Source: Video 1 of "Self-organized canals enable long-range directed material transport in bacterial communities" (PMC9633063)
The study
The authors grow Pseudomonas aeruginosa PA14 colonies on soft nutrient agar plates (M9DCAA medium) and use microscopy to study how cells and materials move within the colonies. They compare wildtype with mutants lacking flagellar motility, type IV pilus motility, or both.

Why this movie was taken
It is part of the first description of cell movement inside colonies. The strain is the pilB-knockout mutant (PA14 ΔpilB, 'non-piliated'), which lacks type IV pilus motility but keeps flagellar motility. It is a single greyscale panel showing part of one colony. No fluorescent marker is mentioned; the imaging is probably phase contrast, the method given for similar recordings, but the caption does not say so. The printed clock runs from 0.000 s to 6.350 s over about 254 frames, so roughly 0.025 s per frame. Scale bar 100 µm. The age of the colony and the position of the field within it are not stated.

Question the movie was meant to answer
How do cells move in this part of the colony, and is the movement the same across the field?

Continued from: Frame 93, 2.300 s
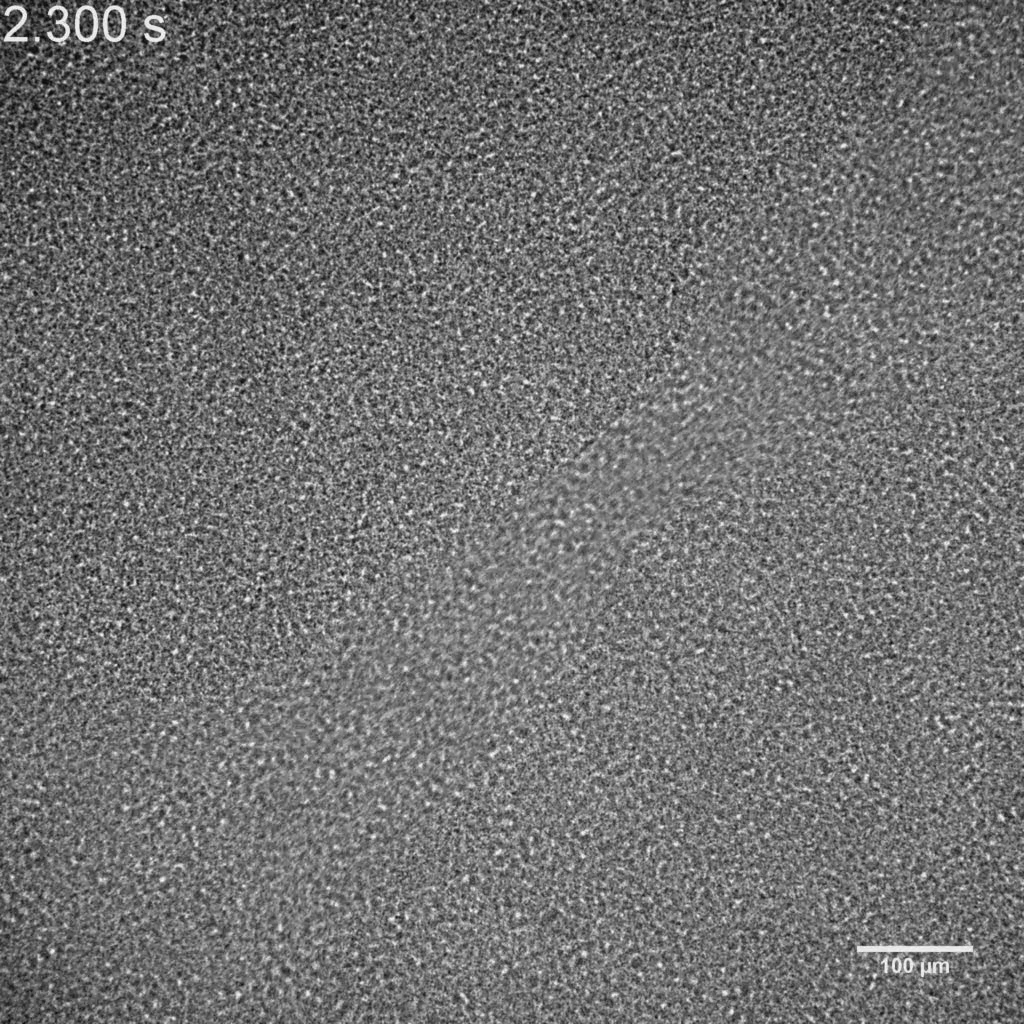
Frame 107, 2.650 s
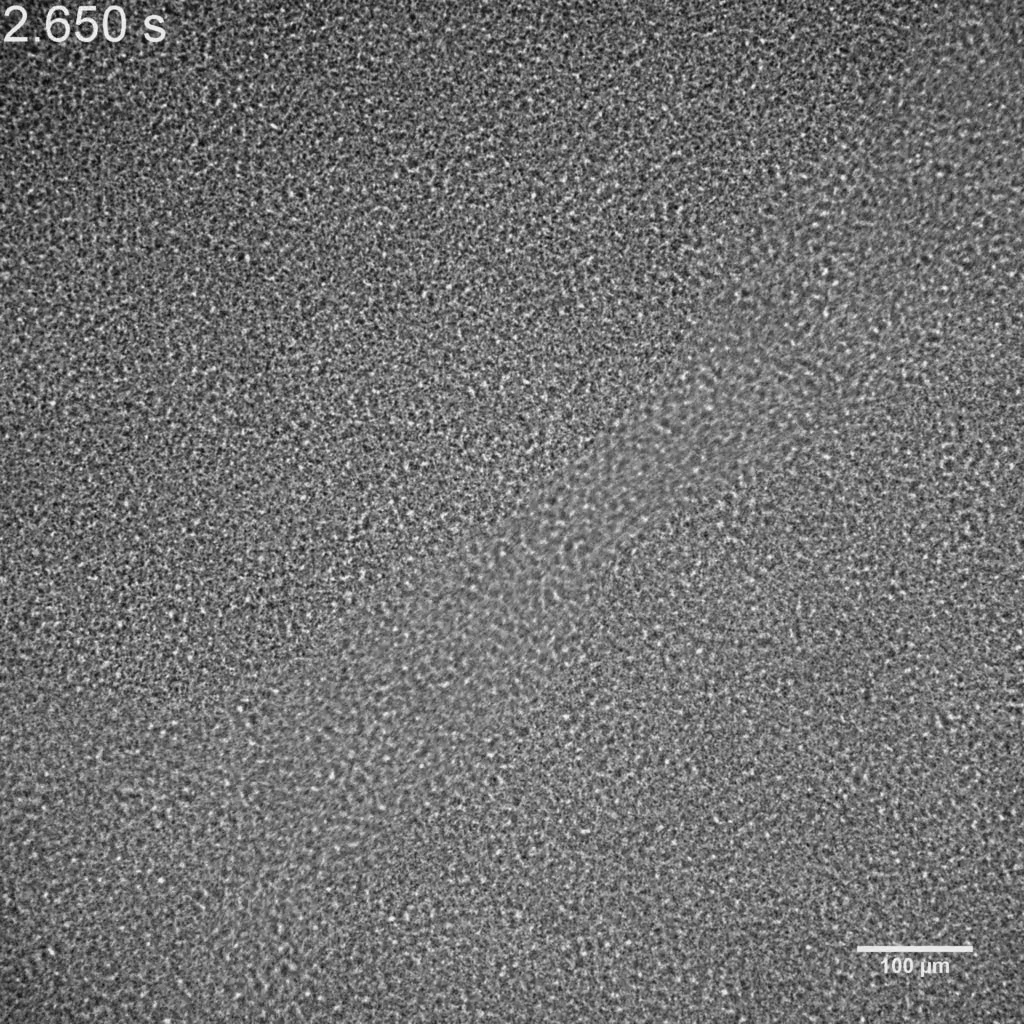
The stream keeps carrying cells along the same channel through 2.650 s, so the drive lasts and the colony has not rerouted the flow. Cells of the sharper bank hold the same line from the narrow stretch to where it bends away, while the cells inside change from frame to frame, alternately smeared and spot-like. The finer grain that came and went on the sharper-bank side at the broad end marks no retreat there.

On the opposite side of the broad end the moving zone keeps drawing in slowly, now about 20 µm from where its margin stood, with the centre still near 200 µm/s. The cells that drop out of the stream join a bank that is itself slowing, to about 4 µm/s. They probably lie where the moving layer is thin or crowded, though depth cannot be read.

A few bright spots keep their places amid changing grain, probably cells stuck beneath the moving layer, cells in a slower margin, or debris.

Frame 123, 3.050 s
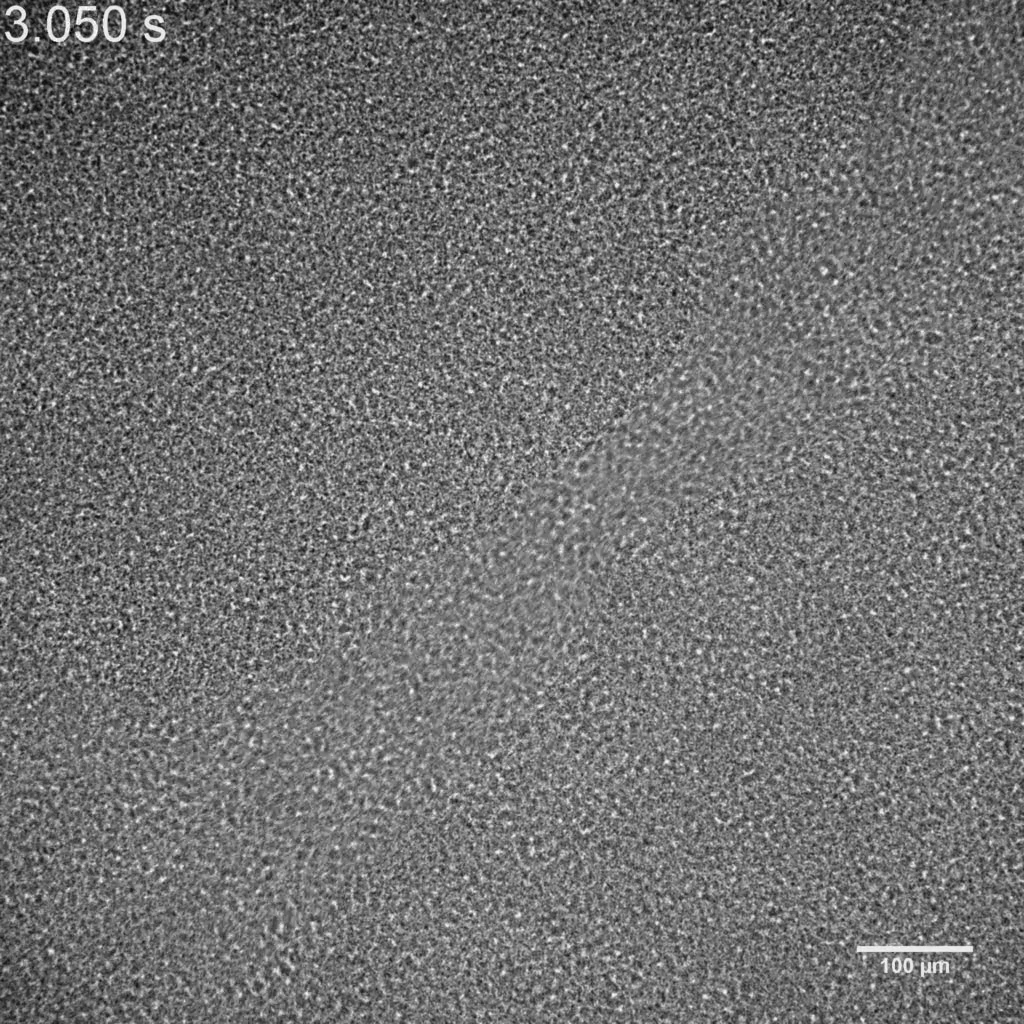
The stream runs on through 3.050 s in the same channel, with its speed in the centre unchanged. The sharper bank keeps its edge and creeps at only about 1–1.5 µm/s, while cells within the stream form a new pattern in every view. Its opposite margin toward the broad end continues to draw in slowly.

The duration now says something about supply. At 200–300 µm/s, cells in the centre have covered some 600–900 µm in 3 s, a large part of the roughly 1 mm course across this field, so many of those first seen in the fast centre should have left. Yet the stream shows no obvious thinning of cells, so they are being replenished from upstream, beyond the field, as part of a longer conduit rather than a local swirl. Cells in slower margins or layers could remain for longer. The driver remains unresolved.

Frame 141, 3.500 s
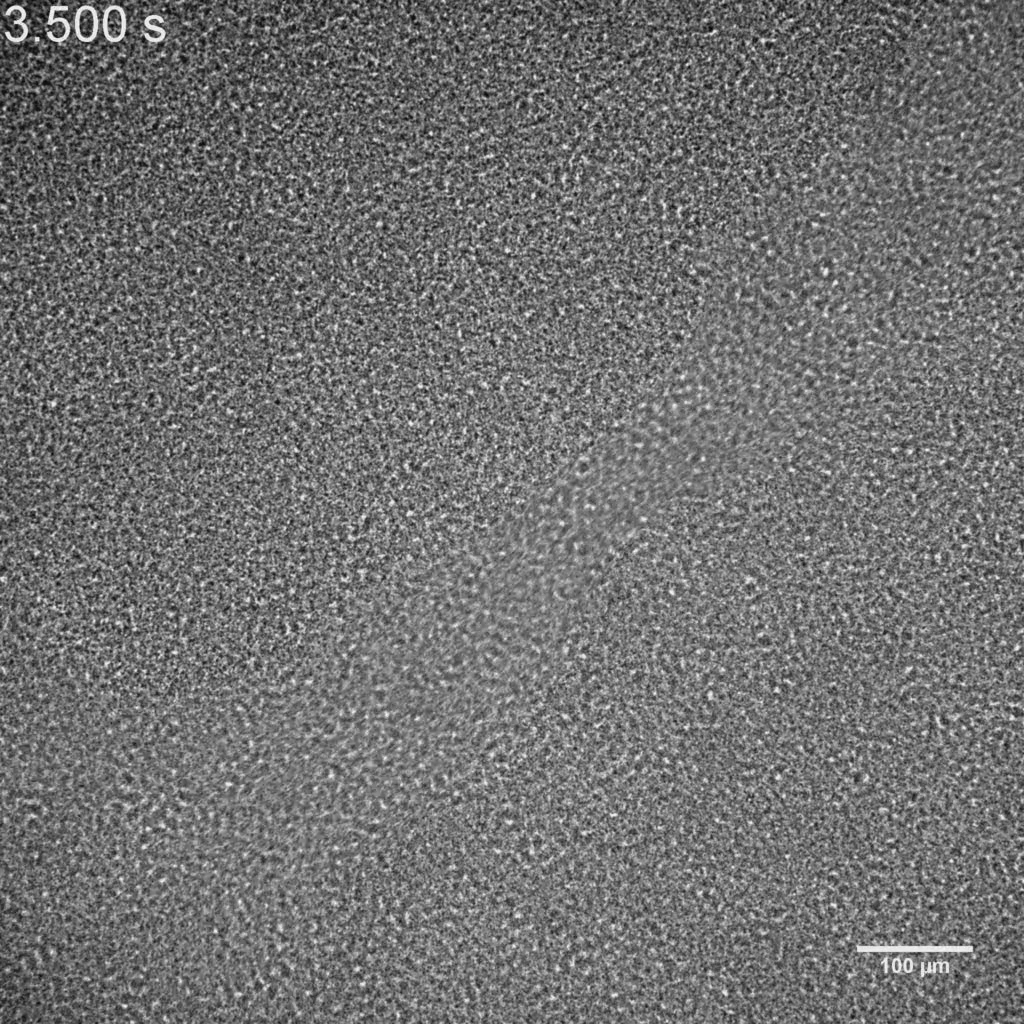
The stream is still being driven through 3.500 s: its centre keeps about 300 µm/s in the narrow stretch while the cells inside form a new pattern in every view. At this scale, inertia cannot keep fluid coasting: if it is about as viscous as water, a channel 100 µm wide would stop within roughly a hundredth of a second once the push ended. The flow must therefore be sustained throughout, by pressure, surfactant gradients or something else not visible here.

The margins behave differently. Cells along the opposite side have been dropping out of the stream, and toward the broad end that margin now stands about 30 µm inside its early position. The opposite bank has slowed to about 3 µm/s and the sharper bank to about 1–1.5 µm/s. So the centre is driven steadily while the looser edge settles. Without PilB these cells cannot anchor by extending pili, so dense packing or matrix is the likelier hold; PA14 is known to rely on the polysaccharide Pel for cell-to-cell contact in biofilms (PMC3029257), but it is not labelled here.

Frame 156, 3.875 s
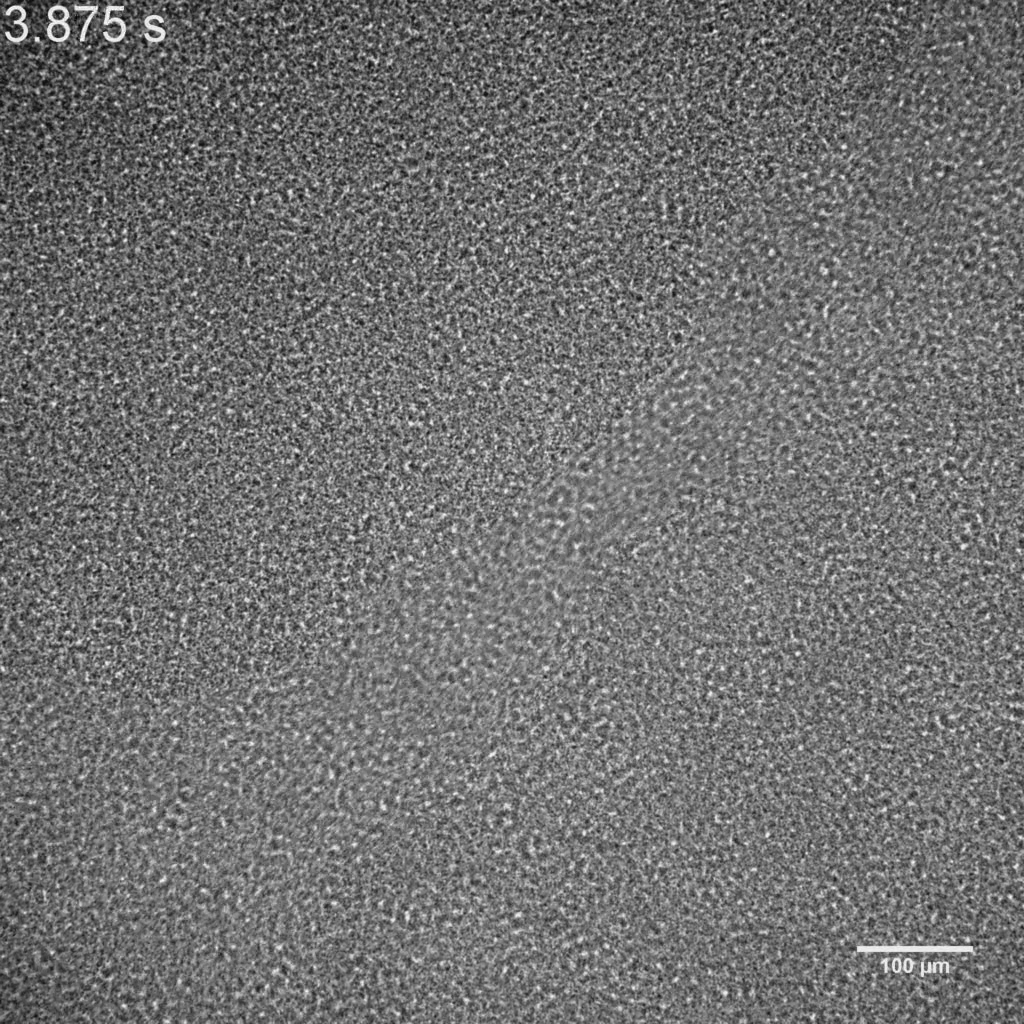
The stream continues through 3.875 s in the same channel at the same central speed, with the opposite margin still drawing in slowly toward the broad end. Cells inside it are again replaced between views, their smearing rising and falling without a trend. Both banks are quieter than before, creeping at about 1 µm/s beside the sharper border and 2–3 µm/s on the other side, so they still confine the movement.

A lasting conduit like this could matter for transport. At 200–300 µm/s, fluid would cross about 500 µm in roughly two seconds, whereas a small molecule diffusing that far would need minutes. The channel could therefore carry cells, and probably their secreted products, between distant parts of the colony, although no cargo is labelled here.

The flow needs a sustained drive, which osmotic water uptake, surfactant gradients, evaporation or gravity could supply.

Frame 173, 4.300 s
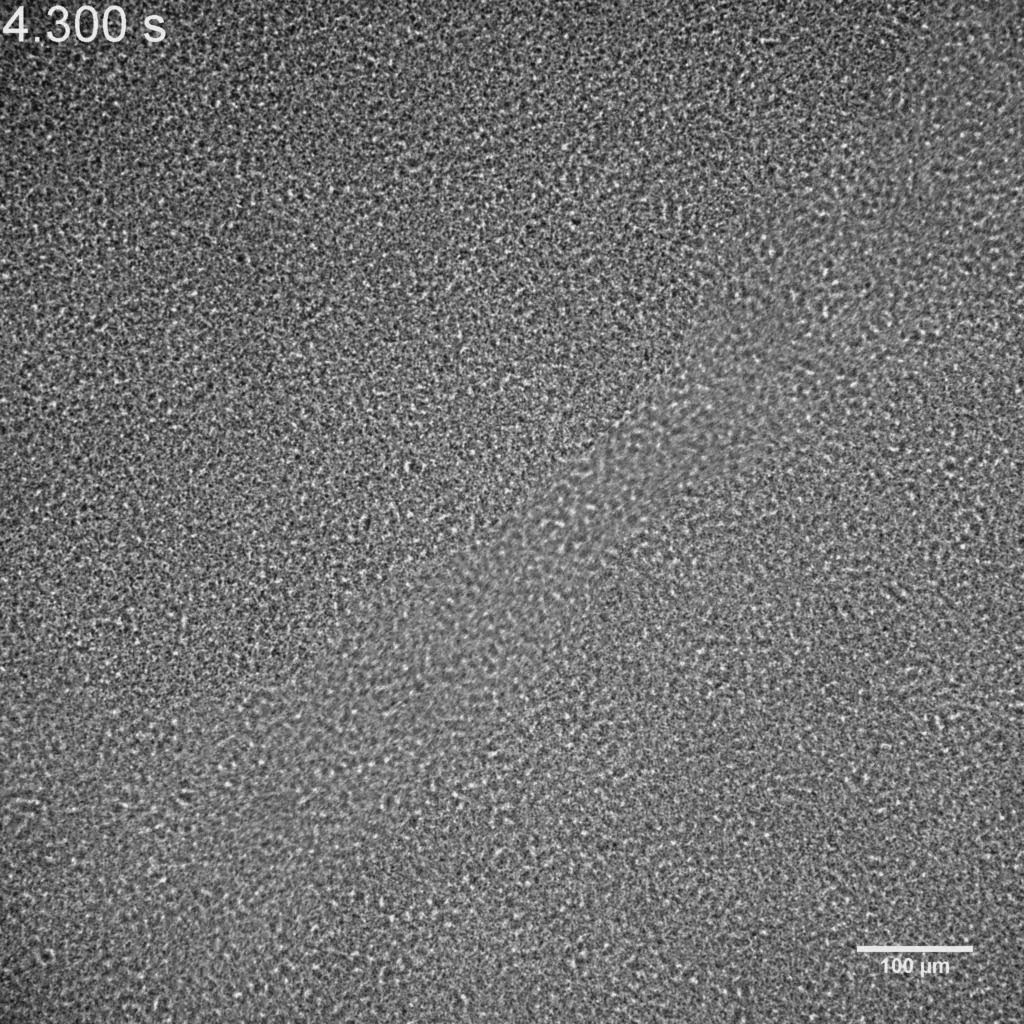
The stream keeps carrying cells along the same channel through 4.300 s, at an unchanged central speed. Its texture again alternates between smeared and spot-like without a trend. The sharper bank keeps its edge, and the margin toward the opposite flank continues to settle, leaving the moving zone some 30–40 µm narrower at the broad end than at first.

How strongly must the banks hold? Speed falls from about 200 µm/s to a few tens of µm/s over some 20–30 µm at the sharper bank, a shear of about 7–8 per second. If the fluid is about as viscous as water, the stress on the bank would be only about a hundredth of a pascal, well below the strength usually measured for biofilms. A matrix-bound bank is therefore possible but not required: crowding or weak cell-to-cell adhesion could be enough. Yet drag on a loose cell at these speeds would exceed typical flagellar thrust, so swimmers straying into the stream would probably be swept along.

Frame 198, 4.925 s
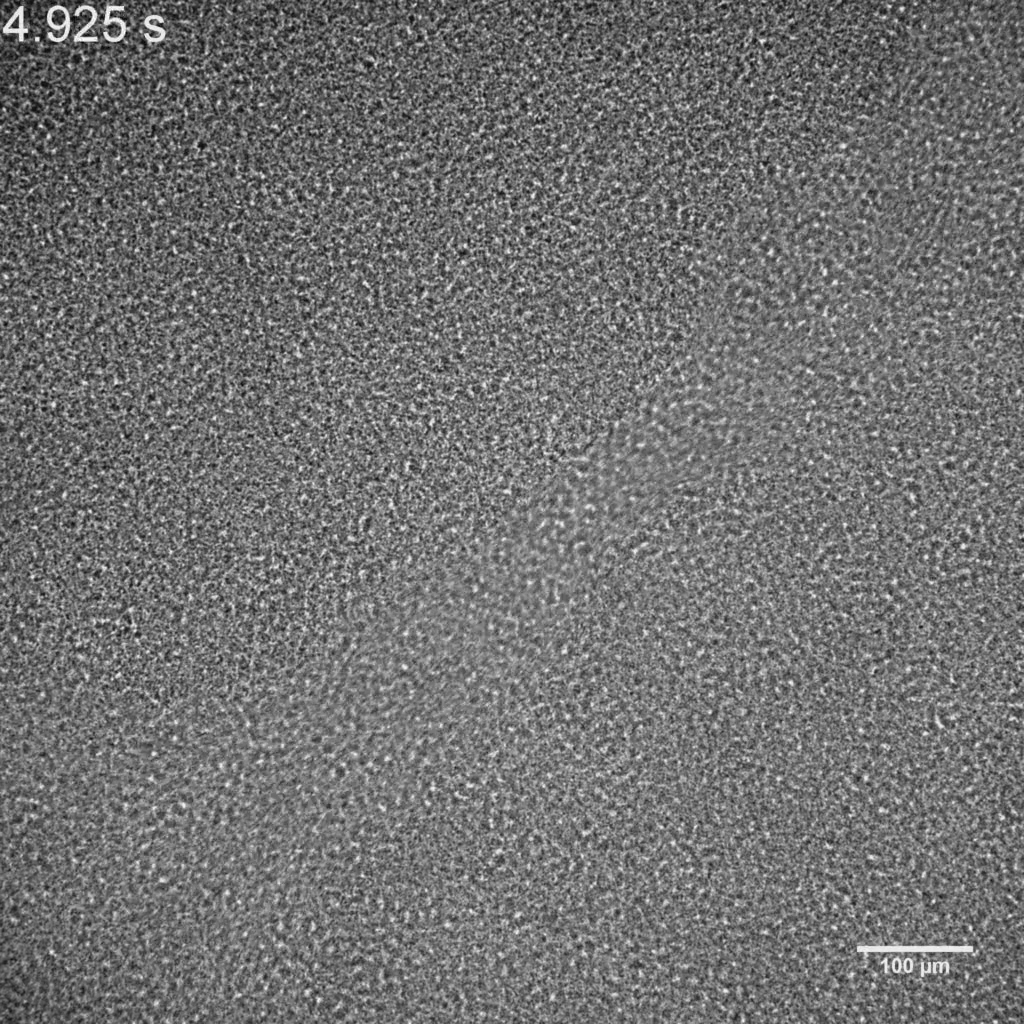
The stream keeps carrying cells along the same channel through 4.925 s, its centre as fast as before. Both banks have nearly settled, creeping at no more than about 2 µm/s, although their pattern still changes slightly over a few tenths of a second, so cells there probably jostle in place.

This steadiness argues against collective swimming as the source of the motion. In a dense *Serratia* layer, for example, swirls of swimming cells move at tens of µm/s and lose their pattern in a fraction of a second (PMC3869797); here one course has lasted almost five seconds at 200–300 µm/s. Fluid carrying the cells remains the better explanation.

The flow occurs without pilus extension. This mutant keeps its flagella, so this movie alone cannot exclude their contribution, but a companion recording from the same study shows streaming channels in a colony that lacks both flagella and pili. A stream of this kind therefore does not need either motility.

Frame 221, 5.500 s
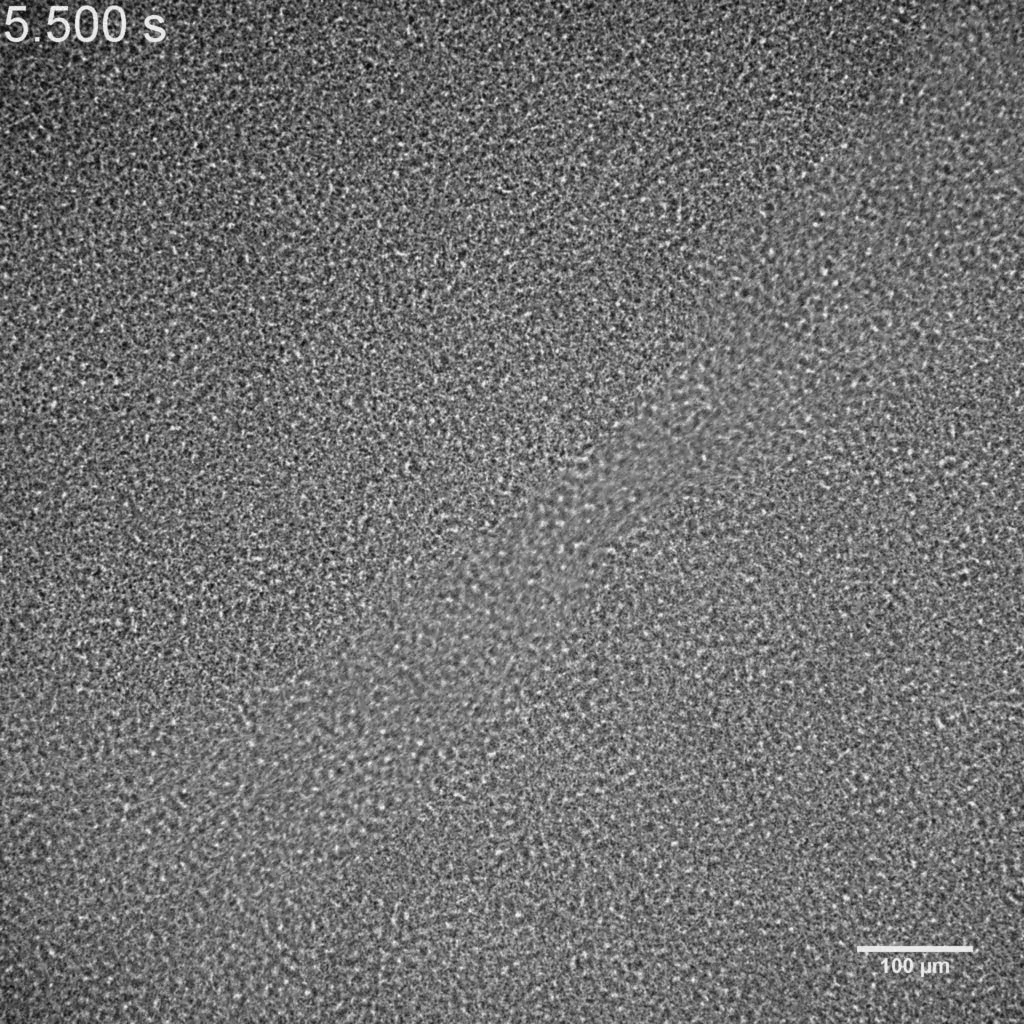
The stream keeps carrying cells along the same channel through 5.500 s, with its central speed unchanged. Cells inside it form a new pattern in each view, while the sharper bank keeps its line along the narrow stretch. On the other side the margin has almost stopped drawing in, and the opposite bank now creeps at only about 1–2 µm/s, so that flank has nearly settled.

Shear at the bank probably affects the cells' orientation too. At about 7–8 per second, rods there should turn over about every two or three seconds and spend most of each turn nearly parallel to the flow. Some streaks may therefore be aligned cells rather than smear. In other motile bacteria, strong shear can trap swimmers, but no build-up is evident along this bank. The driver remains unresolved.

